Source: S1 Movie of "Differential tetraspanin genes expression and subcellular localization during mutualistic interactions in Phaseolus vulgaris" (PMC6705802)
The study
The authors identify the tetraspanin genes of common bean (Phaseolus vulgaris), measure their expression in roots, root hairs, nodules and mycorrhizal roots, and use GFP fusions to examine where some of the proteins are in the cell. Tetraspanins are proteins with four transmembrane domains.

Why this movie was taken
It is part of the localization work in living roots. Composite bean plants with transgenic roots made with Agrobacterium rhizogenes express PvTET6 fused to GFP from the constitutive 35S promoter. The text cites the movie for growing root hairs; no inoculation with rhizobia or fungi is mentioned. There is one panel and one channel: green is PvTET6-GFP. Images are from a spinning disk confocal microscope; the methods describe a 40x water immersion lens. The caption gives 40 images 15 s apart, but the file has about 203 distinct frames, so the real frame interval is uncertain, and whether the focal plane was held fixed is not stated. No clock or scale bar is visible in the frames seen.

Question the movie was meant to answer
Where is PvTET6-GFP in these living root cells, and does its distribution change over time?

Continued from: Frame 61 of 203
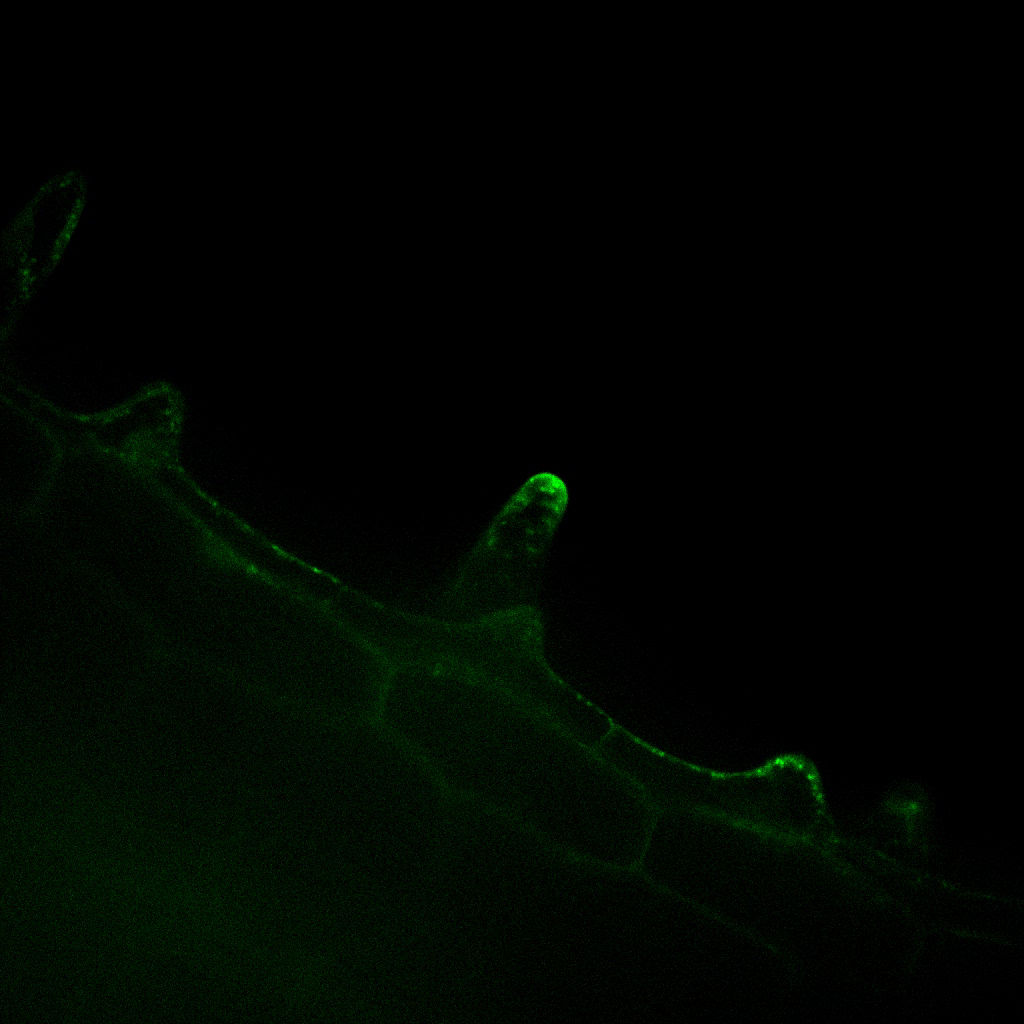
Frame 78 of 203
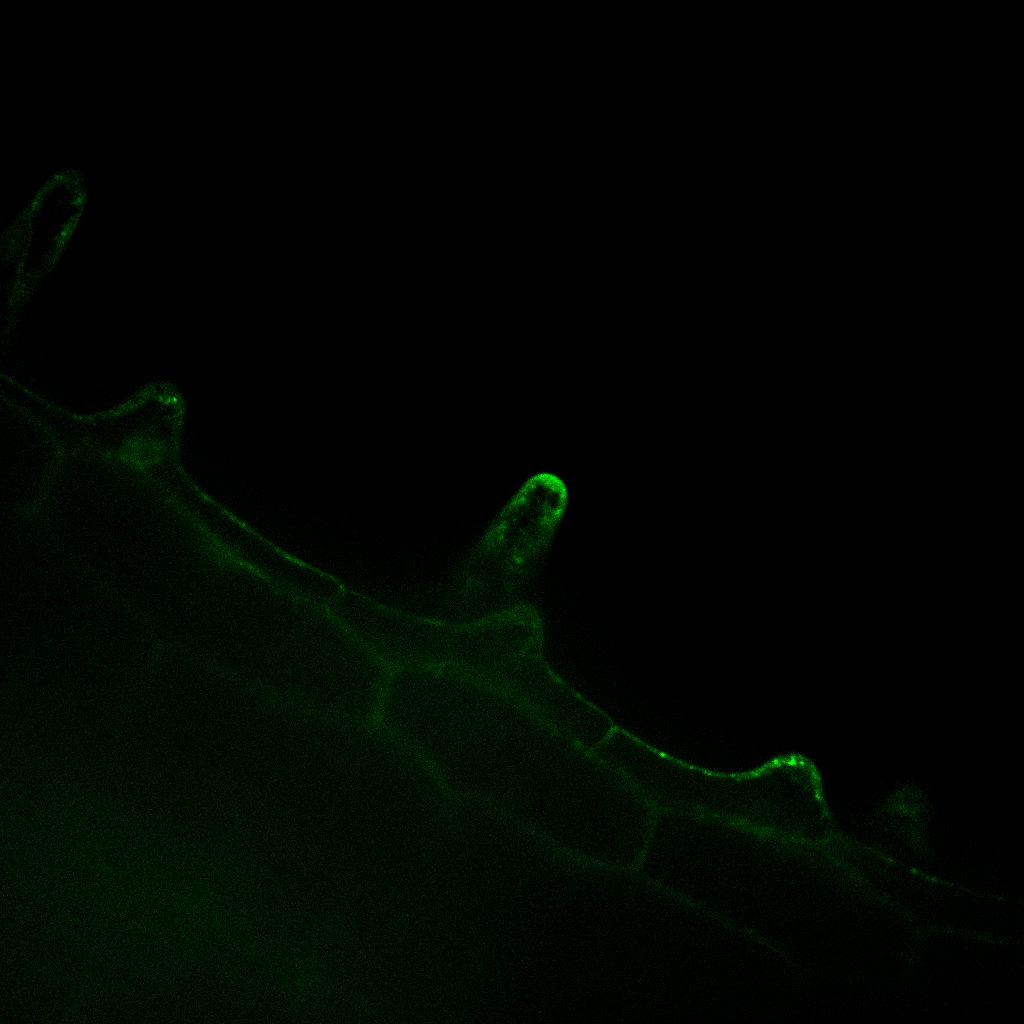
The middle hair's vacuole probably pushes back toward the tip, thinning the cytoplasm that had just filled it. The deep PvTET6-GFP cap shrinks gradually to a rim around the dome as a dark pocket opens beneath it. At the same time a diffuse labelled mass appears at the hair's base and climbs the shank toward the tip, about one hair width in a dozen frames, breaking into puncta as it arrives behind the dark spaces. Other puncta move baseward along the flank facing the third bulge. Cytoplasm is therefore moving both ways inside one hair. Filling and emptying recur without measurable tip advance, so the cap looks more like shifting cytoplasm than a lasting store of vesicles for growth.

Along the epidermal cell beyond the first bulge, the outer line is nearly continuous with beads on it, and the end wall shared with the next cell becomes sharp. A plane nearer these cells' midline, cutting their membranes edge-on, would explain this and strengthens the case for a plasma-membrane pool. The fading neighbouring bulge agrees. The third bulge's puncta partly merge too, so focus may contribute there.

A rounded, diffusely labelled body at the first bulge's base could be the nucleus with surrounding ER and cytoplasm, but no marker confirms it.

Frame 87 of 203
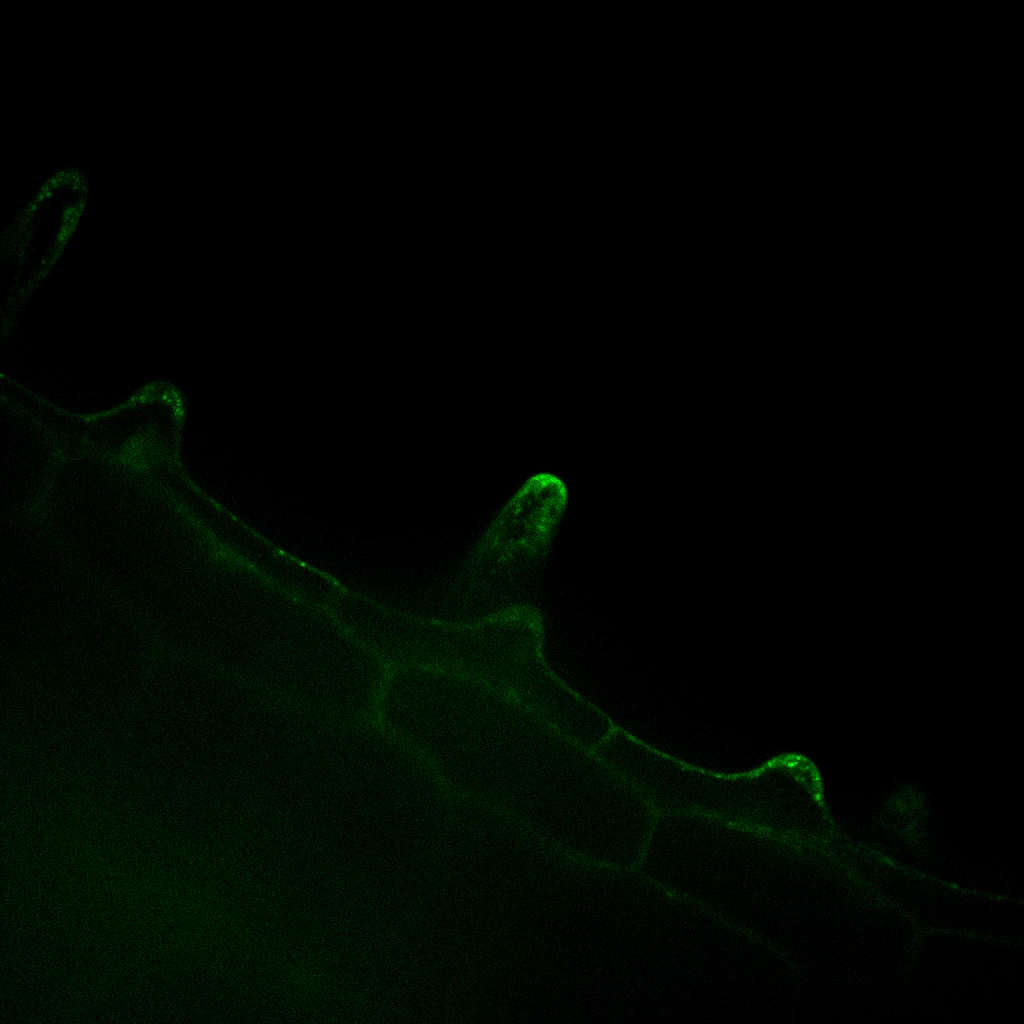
Cytoplasm rich in PvTET6-GFP thickens beneath the dome of the third bulge. Its row of puncta first becomes less distinct, then a broad labelled layer builds inward and down the far flank over several frames, with puncta embedded in it, and the dark interior retreats. Streaming has probably carried endosomes, Golgi-derived bodies or vesicles into the dome, as expected for a site of polarized secretion, but the outline has not measurably expanded. The neighbouring bulge is still fading slowly, so drift in depth may contribute. The first bulge's dome also fills somewhat, with puncta spread through it.

Farther along the third bulge's cell, a bright punctum on the outer line stays put at first, then sets off along the line toward the bulge, covers nearly half a hair width in four frames and fades. A compartment that waits and then runs is typical of myosin-driven organelles in plant cells, and the line it leaves behind persists as a steadier membrane pool. On the cell beyond the first bulge, another bead moves away from that bulge.

In the middle hair, the pocket beneath the dome persists while fine puncta and strands rearrange behind it. The tip again does not advance.

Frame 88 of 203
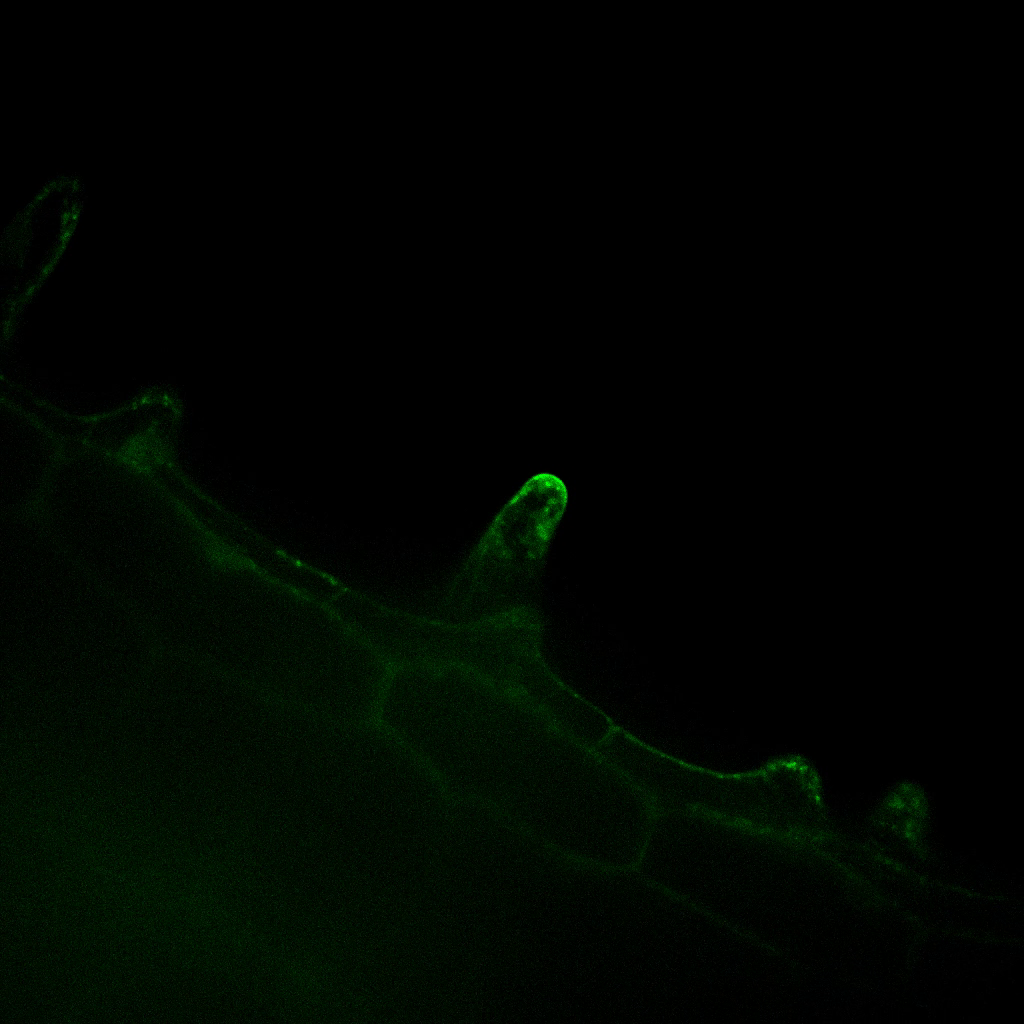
The plane through the root has jumped again, so most of what differs here is depth rather than PvTET6-GFP moving. In one step the neighbouring bulge reappears, filled with speckled label, while the first and third bulges and the first hair's apex dim, much as at frame 18. The neighbouring bulge faded in between, suggesting slow drift followed by a reset, which may have contributed to the gradual changes I read as traffic.

The third bulge's outer line and end wall stay fairly sharp although its thick layer breaks into separate puncta, so sharp outlines elsewhere in a cell do not rule out a depth change at its dome.

In the middle hair, PvTET6 remains strongest at the apical rim and now follows one flank, supporting a membrane pool that extends in depth. Coarser clusters surround dark, vacuole-like spaces, and the tip has not advanced. The diffuse body at the first bulge's base also persists, as a thick structure such as a nucleus with surrounding cytoplasm would.

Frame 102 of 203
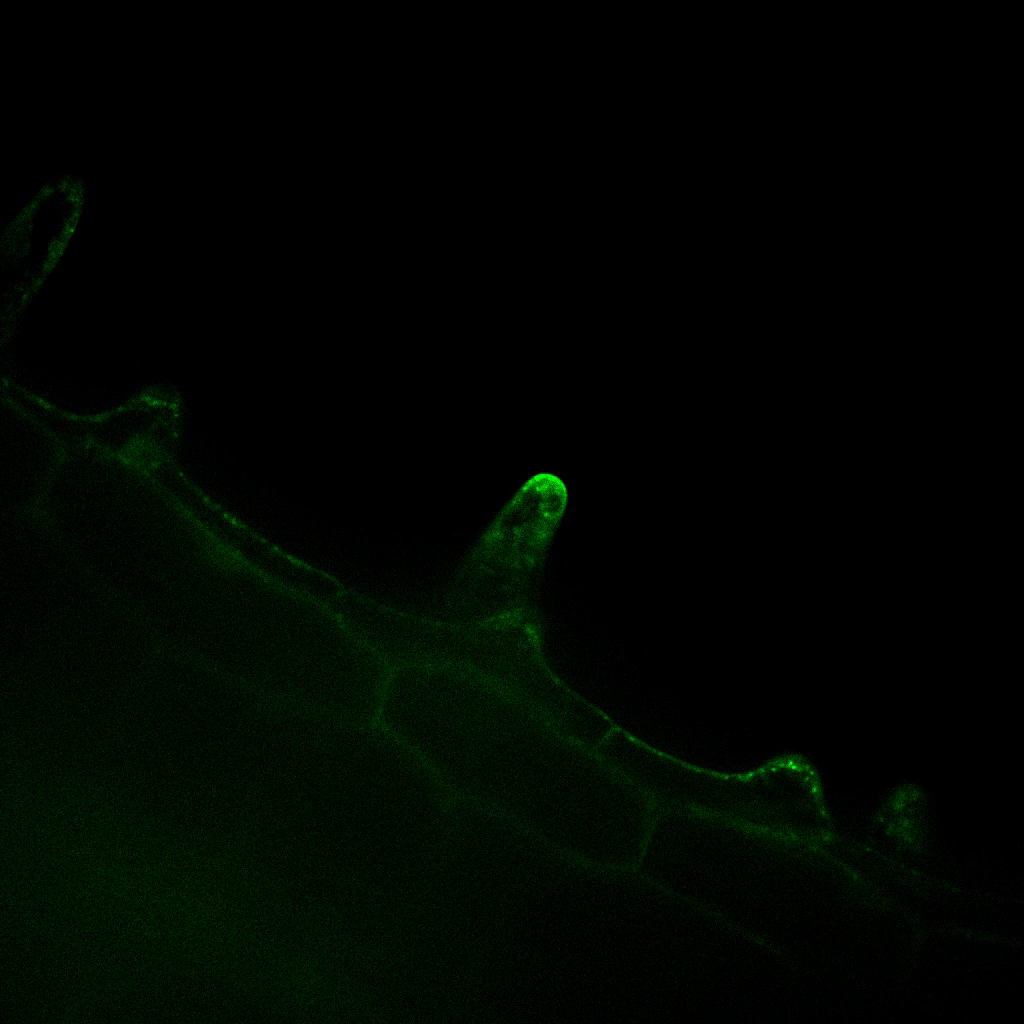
Compartments carrying PvTET6-GFP set off together along the epidermal cell beyond the first bulge. The cluster beside the end wall first creeps and tightens, then leaves as a train of beads running along the outer line toward the first bulge, the leading ones covering about one hair width in ten frames. The beads keep their order on the line, so this is directed transport through thin cortical cytoplasm, probably by myosin on actin, of endosomes, Golgi-derived bodies or similar compartments. The line outlasts the cluster, again favouring a steadier membrane pool.

In the middle hair, the irregular dark spaces are reshaped, ending with a small, rounded pocket ringed by label under the dome, probably a vacuole lobe wrapped in cytoplasm. Puncta drift baseward along the flank facing the third bulge. PvTET6 stays strongest at the apical rim, and the tip does not advance.

The third bulge's puncta form a beaded row along its dome and far flank. However, the neighbouring bulge fades while the first and middle bulges sharpen, as in the drift after frame 18, so this third-bulge cycle may largely be changing depth.

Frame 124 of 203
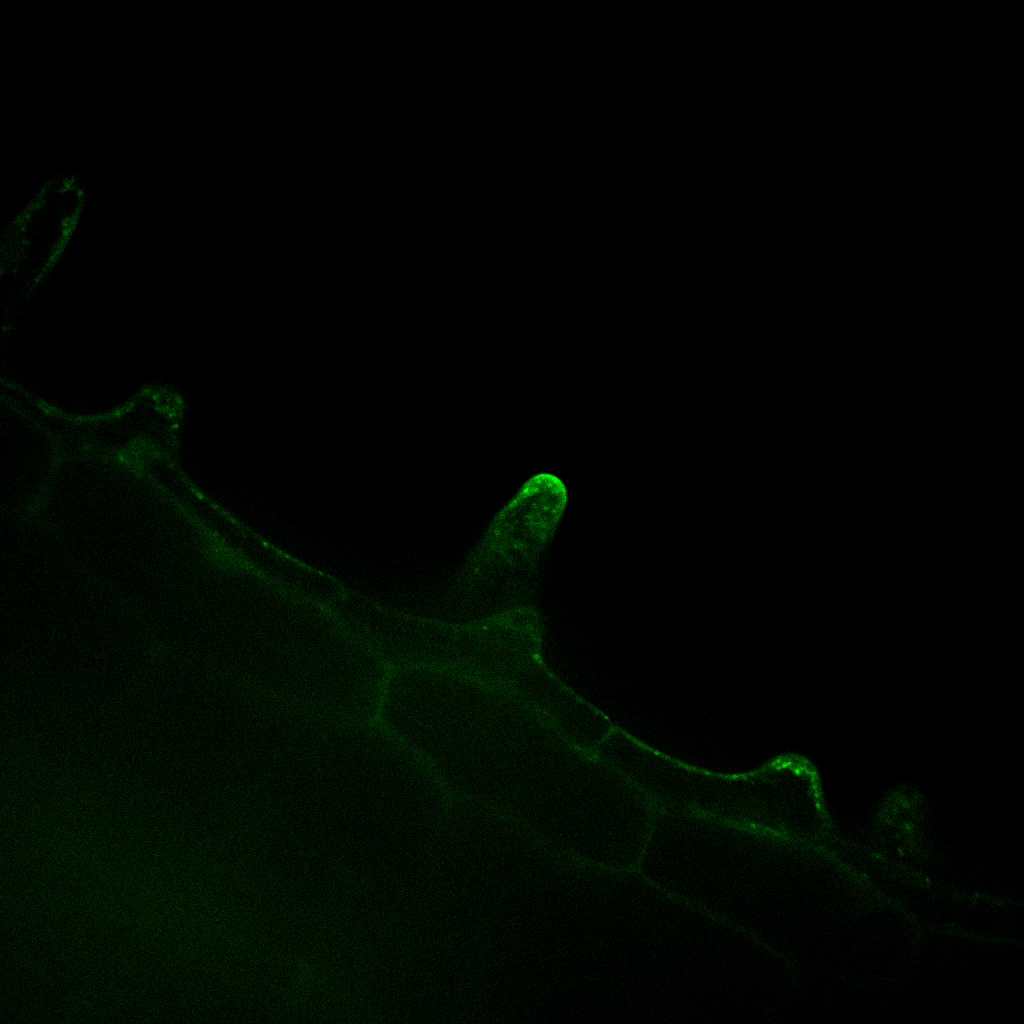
The middle hair's apex fills with cytoplasm again, probably as the vacuole lobe withdraws. The small pocket under its dome gives way to dark spaces farther back, then to a distinct rounded pocket behind a PvTET6-GFP cap. That pocket is soon lost among puncta, and a deep cap is present at the end while finer labelled material spreads along the shank. Puncta drift baseward along the flank facing the third bulge and tipward along the opposite flank. Streaming that goes up one side and down the other would bring endosomes or secretory vesicles into the tip and also take them away, so the cap need not mean growth. The neighbouring bulge keeps nearly the same brightness, so depth is a weaker explanation here than in the previous refilling. The tip still does not advance.

Along the epidermal cell beyond the first bulge, the train of beads completes its run to the bulge, and later beads follow in the same direction at varying speed while the outer line remains. In the third bulge, puncta gather toward the top of the dome and partly merge, and the first bulge's apex becomes ringed by puncta.

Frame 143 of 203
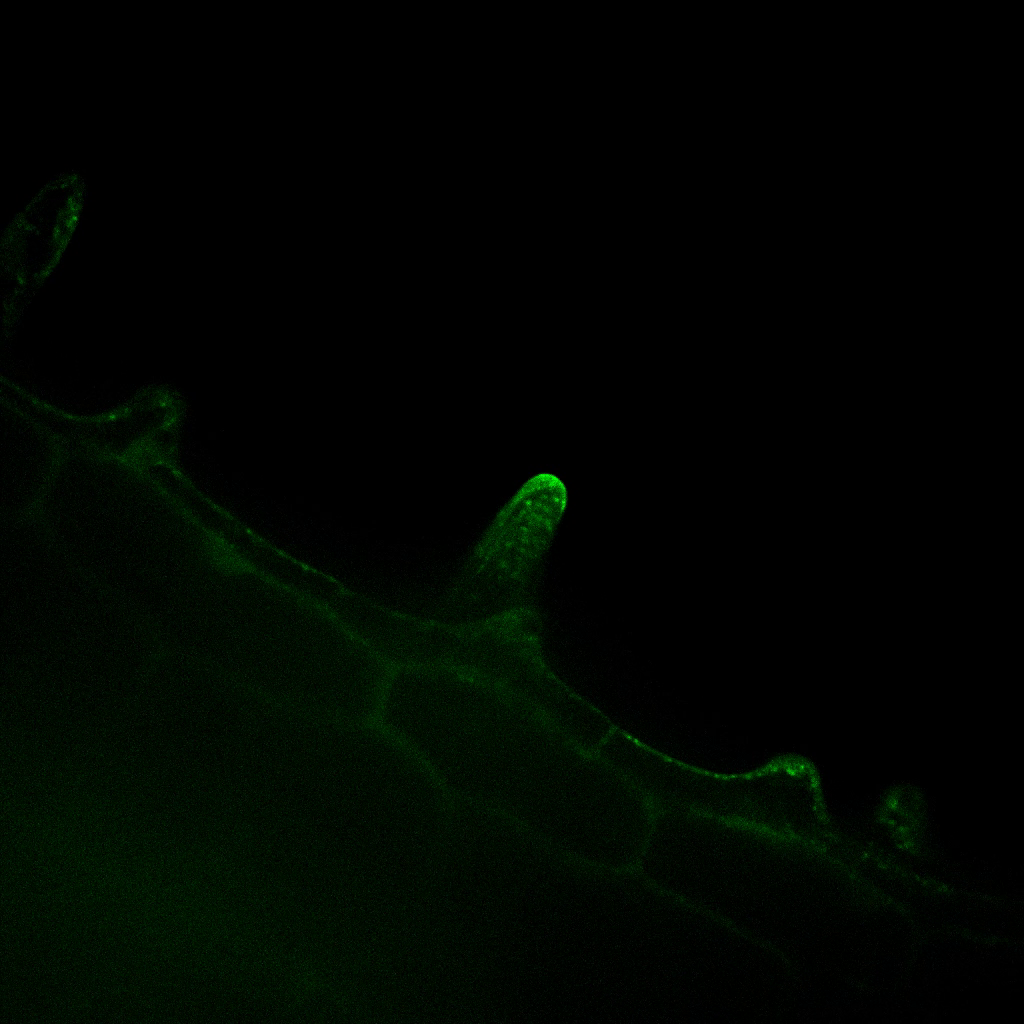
The middle hair's cytoplasm streams, carrying PvTET6-GFP compartments into the outer shank. Puncta behind the dome first regroup. Coarse clusters then rise from near the hair's base, travel tipward through the middle of the shank and arrive as many separate spots partly aligned with the hair's long axis. Other spots move baseward along the flank facing the third bulge and tipward along the opposite flank. Circulation of this kind is typical of organelles such as Golgi bodies in Arabidopsis root hairs, where they ride actin bundles (PMC3953408), so the rows of spots probably mark such tracks, although actin is not labelled. The tip still does not advance.

The neighbouring bulge becomes clearer only late in the interval, while the first bulge's dome and some cortical walls soften, so drifting depth may add spots to the last frames but does not explain the earlier runs.

In the third bulge, puncta reach down the far flank, then crowd under the dome as the flank dims. On the adjoining epidermal cell, beads run along the outer line toward the first bulge; one then stops, and most of the others are lost while the line remains, again consistent with mobile compartments beside a steadier membrane pool.

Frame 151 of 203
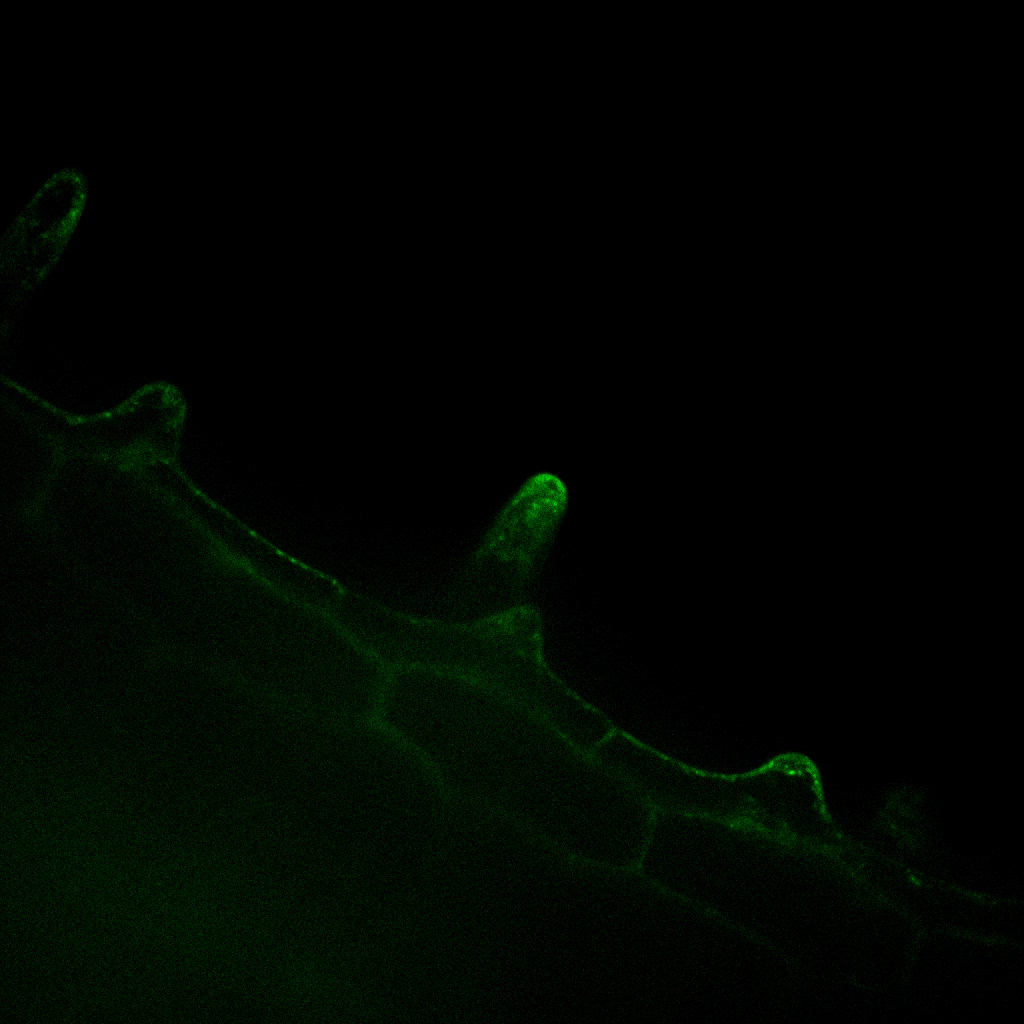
The third bulge holds a compact group of PvTET6-GFP compartments beneath its dome, separate from the labelled cell edge. A few puncta in the crowded dome brighten and draw together over several frames. When the dome's outline then sharpens into a continuous line, they remain just inside it. This is good evidence for two pools, one at or near the plasma membrane and one in internal compartments, probably endosomes, Golgi/trans-Golgi bodies or grouped vesicles. A faint strand also crosses this cell's dark interior for a few frames, probably cytoplasm spanning the vacuole.

The plane moves twice. The interval opens with a jump like those at frames 18 and 88: the neighbouring bulge brightens and fills with a row of puncta while the first bulge's dome and the outer line soften. Over the last three frames this reverses and goes further, so the neighbouring bulge nearly disappears as the first and middle bulges and the end walls become crisp. The sharpening of the third bulge's outline is therefore mostly depth, and my slow drift followed by reset was too simple.

In the middle hair, the lengthwise rows of spots are lost. Label first rings a dark space behind the apex, then becomes more diffuse, consistent with shifting vacuole lobes, cytoplasm and the changing plane. The tip has not advanced.

